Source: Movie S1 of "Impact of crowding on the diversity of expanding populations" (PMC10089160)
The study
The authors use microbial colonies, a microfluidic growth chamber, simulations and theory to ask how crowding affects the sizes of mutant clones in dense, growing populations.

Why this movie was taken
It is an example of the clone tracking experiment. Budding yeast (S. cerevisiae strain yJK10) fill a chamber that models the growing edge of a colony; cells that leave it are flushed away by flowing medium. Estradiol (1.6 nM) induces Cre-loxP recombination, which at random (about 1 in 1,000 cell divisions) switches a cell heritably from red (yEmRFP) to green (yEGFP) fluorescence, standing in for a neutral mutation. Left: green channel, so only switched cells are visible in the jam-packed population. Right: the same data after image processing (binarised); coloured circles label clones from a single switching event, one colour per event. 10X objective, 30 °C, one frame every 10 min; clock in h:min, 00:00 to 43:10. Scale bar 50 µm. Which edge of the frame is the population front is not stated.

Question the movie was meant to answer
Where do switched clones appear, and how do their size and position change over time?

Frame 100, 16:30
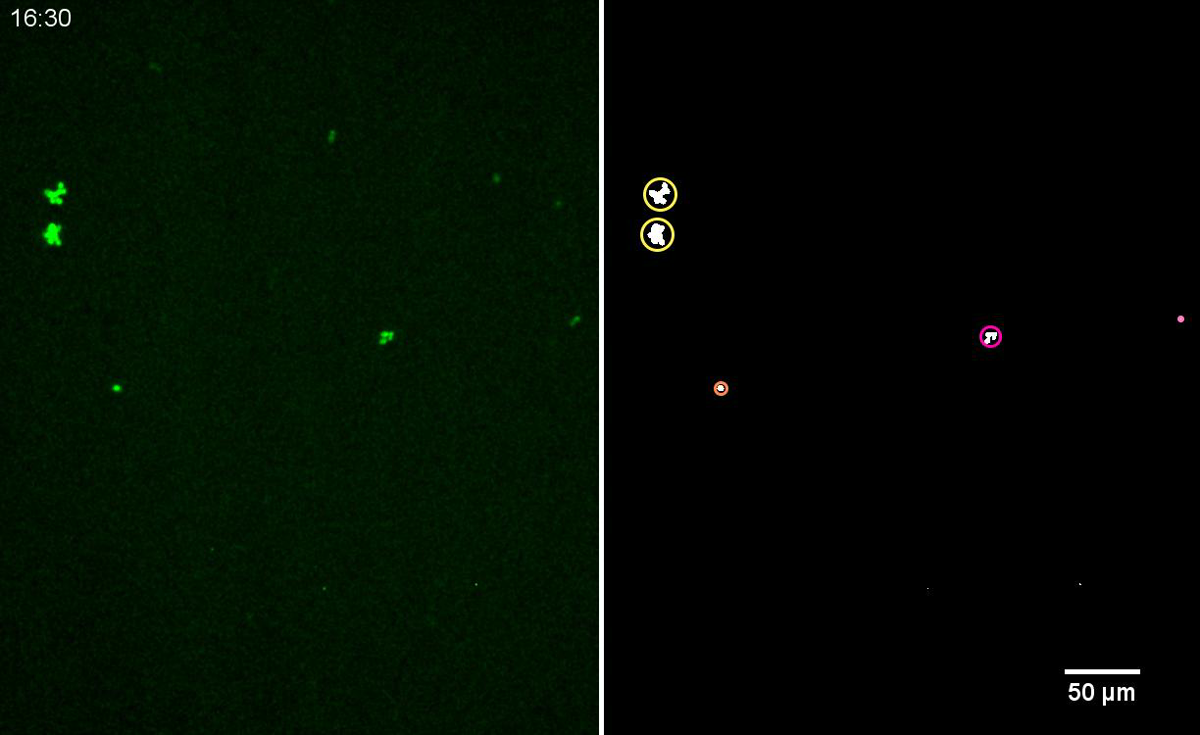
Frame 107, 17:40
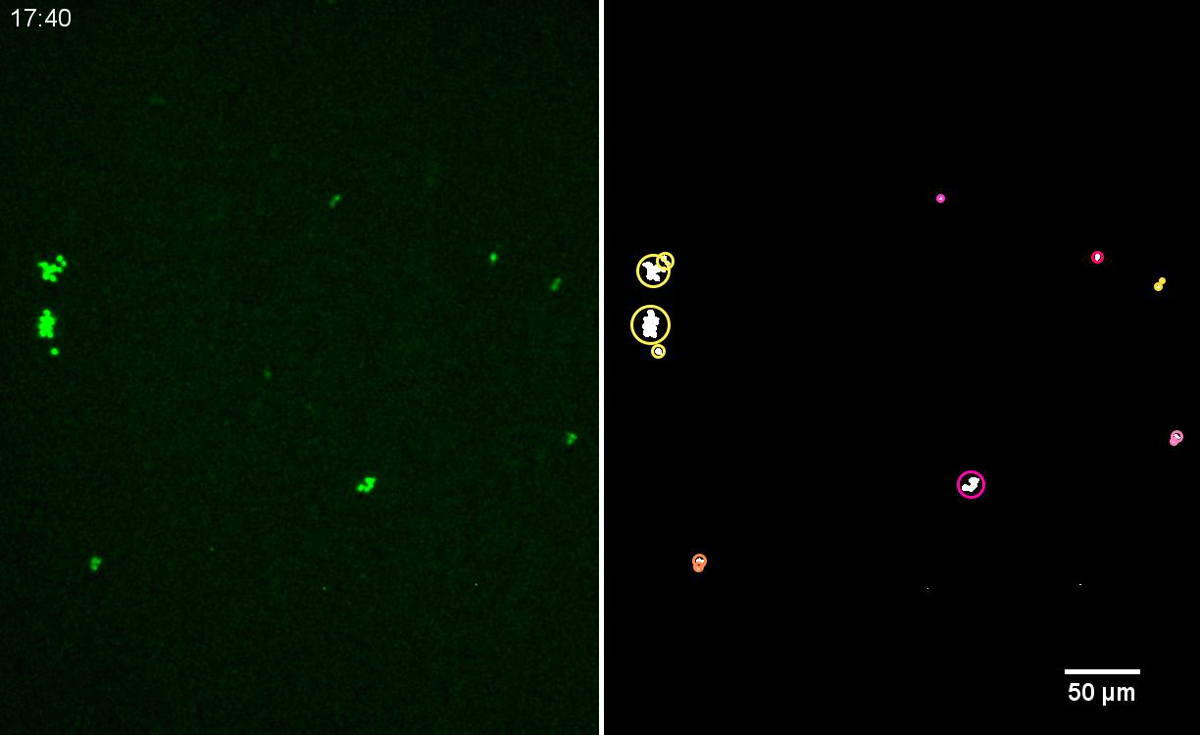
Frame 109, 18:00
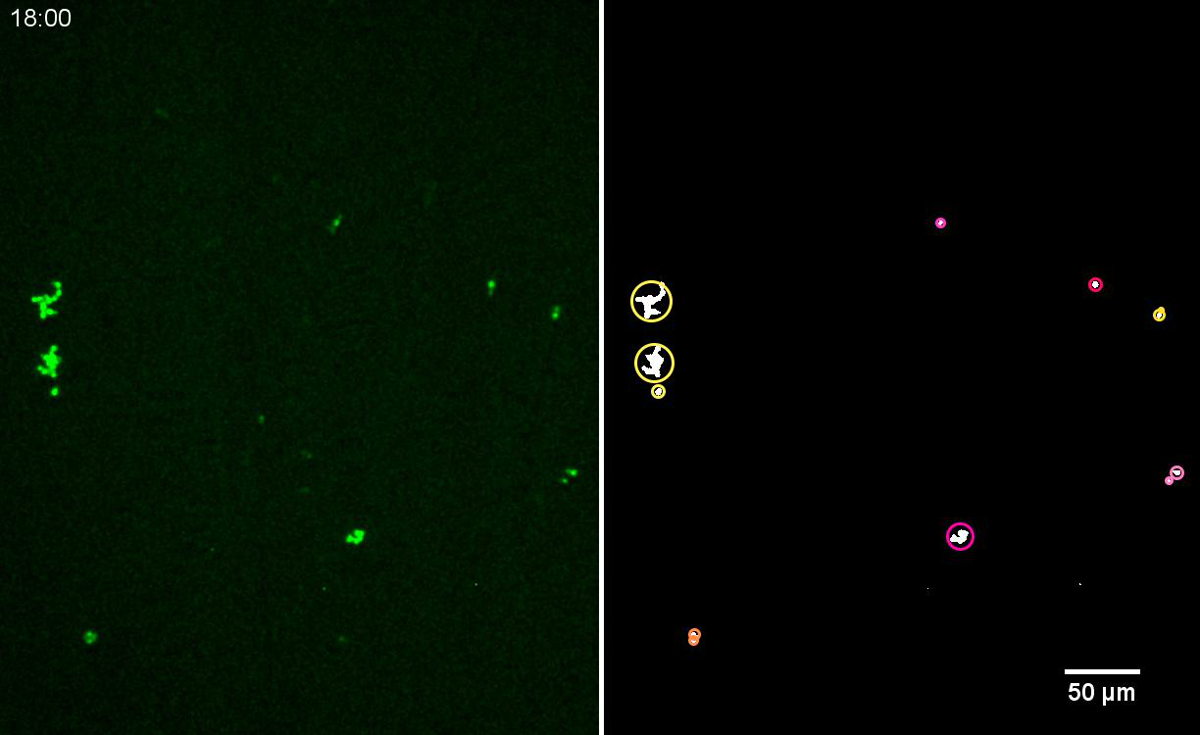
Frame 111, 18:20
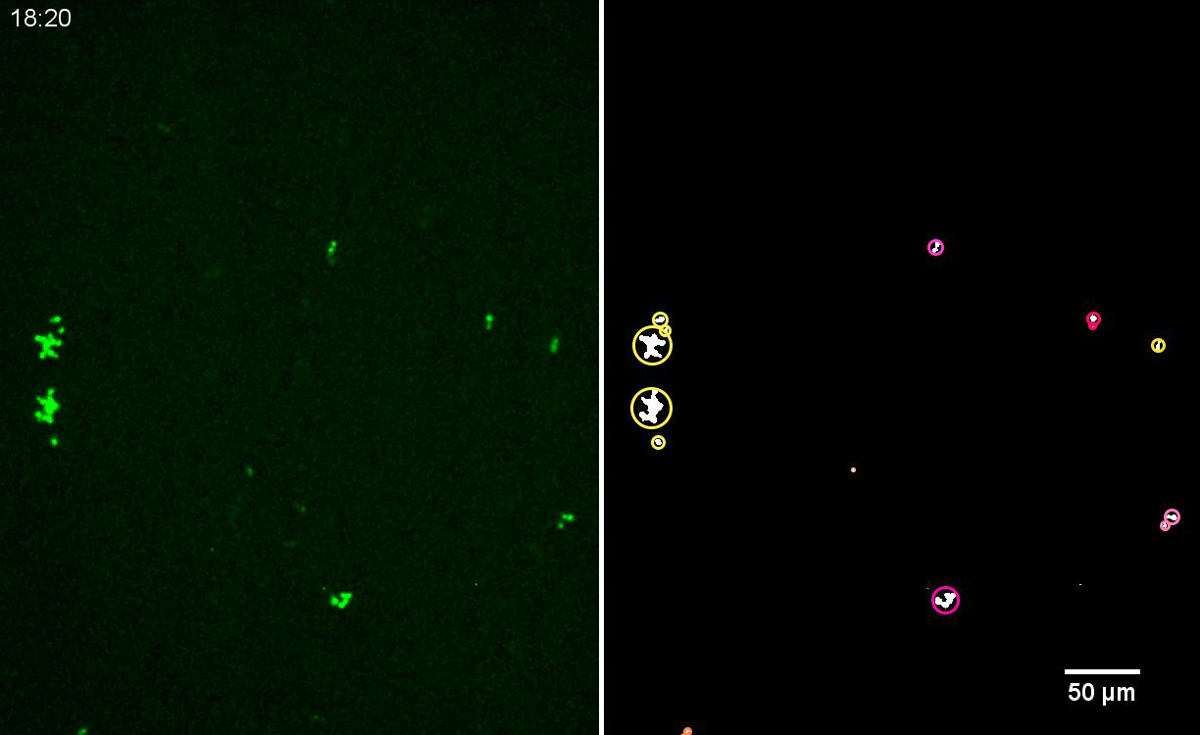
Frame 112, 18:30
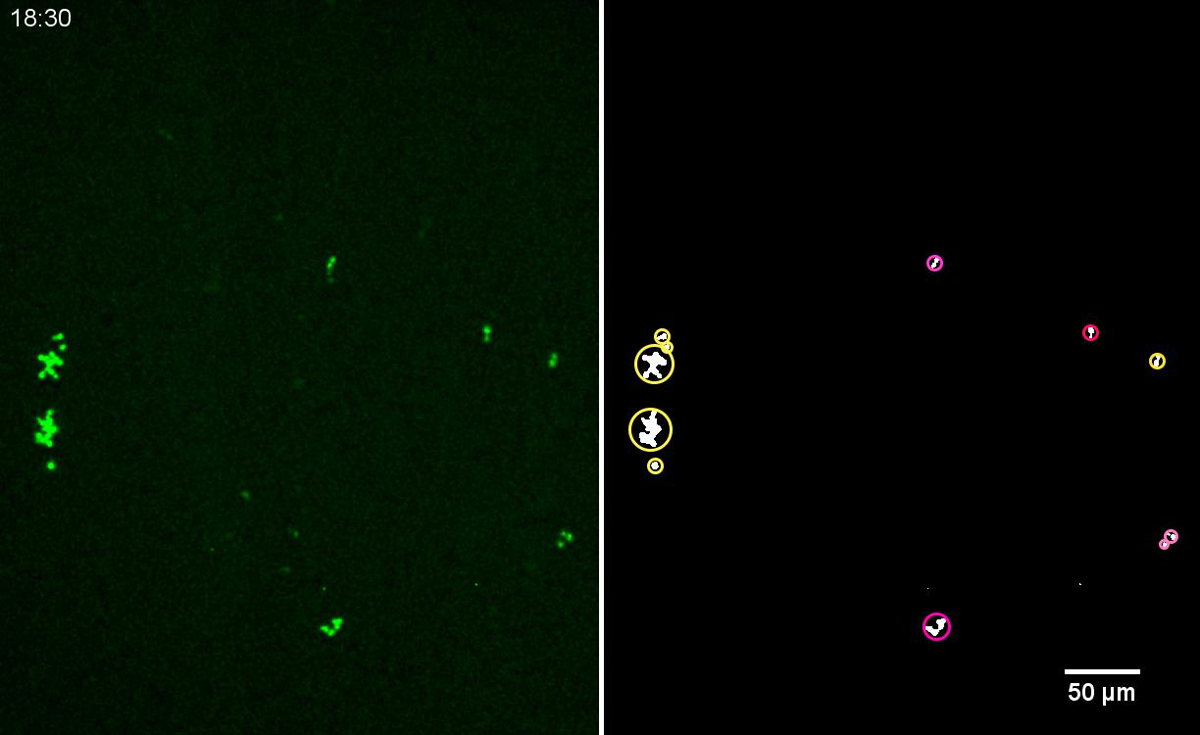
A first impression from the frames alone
Growth may set both the reporter delay and the expulsion time, hiding a nearly fixed fraction of switches. Seen: many cells are faint well before they are marked. Some leave uncircled or cross threshold only near the exit (18:20-19:30). Established: at constant synthesis, a stable protein approaches steady state with a half-time of about one cell doubling, because growth dilutes it. Inference: a delay of about 2 h is therefore expected here without slow maturation. Because travel time to the exit also scales with doubling time, a delay of about one doubling would hide switches in roughly the downstream half of the chamber at any growth rate. As a rough check, a field of about 400 by 490 µm filled by one layer of 5 µm cells holds some 8,000-9,000 cells. One switch per 1,000 divisions then gives about 3 per hour, whereas the sampled frames show only around 50-55 marked clones in 43 h. The shortfall fits partial loss, but layer number and true rate are unknown. Phenotypic delay in real mutants could similarly make crowding expel genotypes before they are expressed.

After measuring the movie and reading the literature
Late-born switched cells can leave uncounted
In this one movie, 15 of 69 newly brightening yeast spots were never marked as switched, 12 of them first seen near the exit, but most faint specks were a separate, permanently dim kind of object and the cause of the slow brightening was not tested.

Three things the claim needs could not be tested: a second growth rate, unclipped brightness of mature clones, and a count of switched but dark cells in the outflow. What follows concerns one movie.

In this chamber cells are carried off by the growth of cells upstream. Spot speed rises linearly with distance, doubling about 138 min, with the front at the top, in agreement with the paper's velocimetry. A cell born in the downstream half leaves within about one doubling.

The first reader saw faint spots before circles. Tracking shows two populations. One rises: 33 tracks caught while faint crossed a uniform threshold a median of 70 min after first detection. The other stays dim: 118 of 148 never-marked tracks are flat, often for one to two doublings. They are real, their light grows more slowly than proliferation would predict, and their identity is unknown. Most of the faint uncircled spots in frames 93-126 belong to this class, so the reader's picture of many near-threshold clones is overstated.

The rising class does show loss near the exit, less than I first counted. A recheck beyond the ends of tracks found that 12 of 29 apparently unmarked onsets were marked after all. Of 69 resolvable onsets, 15 were never marked; 12 of these were among the 19 first seen at 400 px or beyond, against 1 of 34 in the top 300 px. Eight of the 15 were followed to within the last 100 px; the rest depend on extrapolation. Loss at 400-500 px (11 of 16) exceeds what the median 70-min delay predicts, perhaps because delay was measured only in survivors.

By geometry, delays of 64-139 min hide 28-50% of births. 'About half' is the upper end, and the part before first visibility is extrapolated.

The cause is only partly supported. Growth dilution of a stable protein must act (established knowledge), but an extra, poorly bounded lag fits better, a nearly straight rise fits as well, and 81% of old-clone spots are clipped. A fraction fixed at any growth rate is untested. The count shortfall is not evidence, since the paper's rate came from observed switches and my count falls within its error.

I found no mention of this delay in the parts of the paper and supplement examined. A uniform delay would keep the n^-2 law but lower the inferred switch rate (inference). Phenotypic delay that biases mutation rates is known in bacteria and reporter lag after Cre excision in yeast. What remains new is the crowded, flowing setting.

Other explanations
1. PERSISTENTLY DIM OBJECTS, not clones in waiting, explain most faint uncircled spots. Supported: 118/148 flat tracks; paired flux rose 1.40x (95% 1.19-1.60, 59 tracks) where constant-brightness proliferation predicts about 2.1x, while the same aperture shows marked clones rising about 18-fold. Aperture loss could lower the ratio. Identity (dead, autofluorescent, slow, out of focus, low expressers) unknown. Separate class: 0.9.
2. FIXED-TIME DELAY in minutes (transcription, maturation). Not excluded: one growth rate only. 0.3 as dominant term; a mixture is likely.
3. LOW TRUE SWITCH RATE explains the reader's count shortfall. Supported: 58-70 automatically linked clones with the reader's assumed 9,000 cells gives 4.9-6.0e-4 per division, inside the paper's 7.1 +/- 4.8e-4, itself derived from observed switches. The shortfall argument is circular.
4. TRACKING LOSS produces apparent exit losses. Partly true: it accounted for 12 of my original 29 unmarked onsets, and 7 of the remaining 15 were not followed close to the exit. Eight were followed to y>=640.
5. DISPLAY OR THRESHOLD ARTEFACT: position-dependent marking disfavoured; video compression of the faintest stage not excluded.

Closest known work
Nearest: PMC7307788 (opened, passages): models phenotypic delay including accumulation of a new product; finds accumulation matters only in a narrow range, while dilution of old sensitive protein leads to underestimated mutation rates. Same: delay hides genotypes and biases rates. Different: bacteria, fluctuation tests, no flow or expulsion.
PMC5839593 (opened): E. coli delay of 3-4 generations from effective polyploidy, with single-cell YFP. Same: genotype precedes phenotype. Different cause, no crowding.
PMC7997657 (opened): yeast LiCre; states that fluorescent reporters need a delay after excision. Same: reporter lag. Different: no washout.
PMC5802385 (opened): no GFP maturation detected in yeast, mCherry 17 +/- 10 min; this speaks against a long GFP maturation lag.
PMC5059437 and PMC9789051, opened: related Cre switch systems in colonies; passages read do not address this.
PMC10718426 (listing only): expulsion of cells from microchannels.
Left as new: only the setting, a reporter lag combined with expulsion by growth in a dense chamber, measured in one movie.

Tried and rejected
My own first counts (29 of 71 unmarked; 1/16 marked at 400-500 px; track 99 never circled) were wrong and are replaced by a check. Faint tracks as future clones in general: rejected by the flat class. Dim spots as noise: rejected by three controls. Loss inferred from the count shortfall: circular. Identifying dilution from curve shape: free-rate and lag fits are not separable, and lag fits reached their bounds in checks. Marked-position histogram: a uniform delay predicts the same shape, so uninformative. A hand-followed dim cluster was contaminated by newly rising spots.

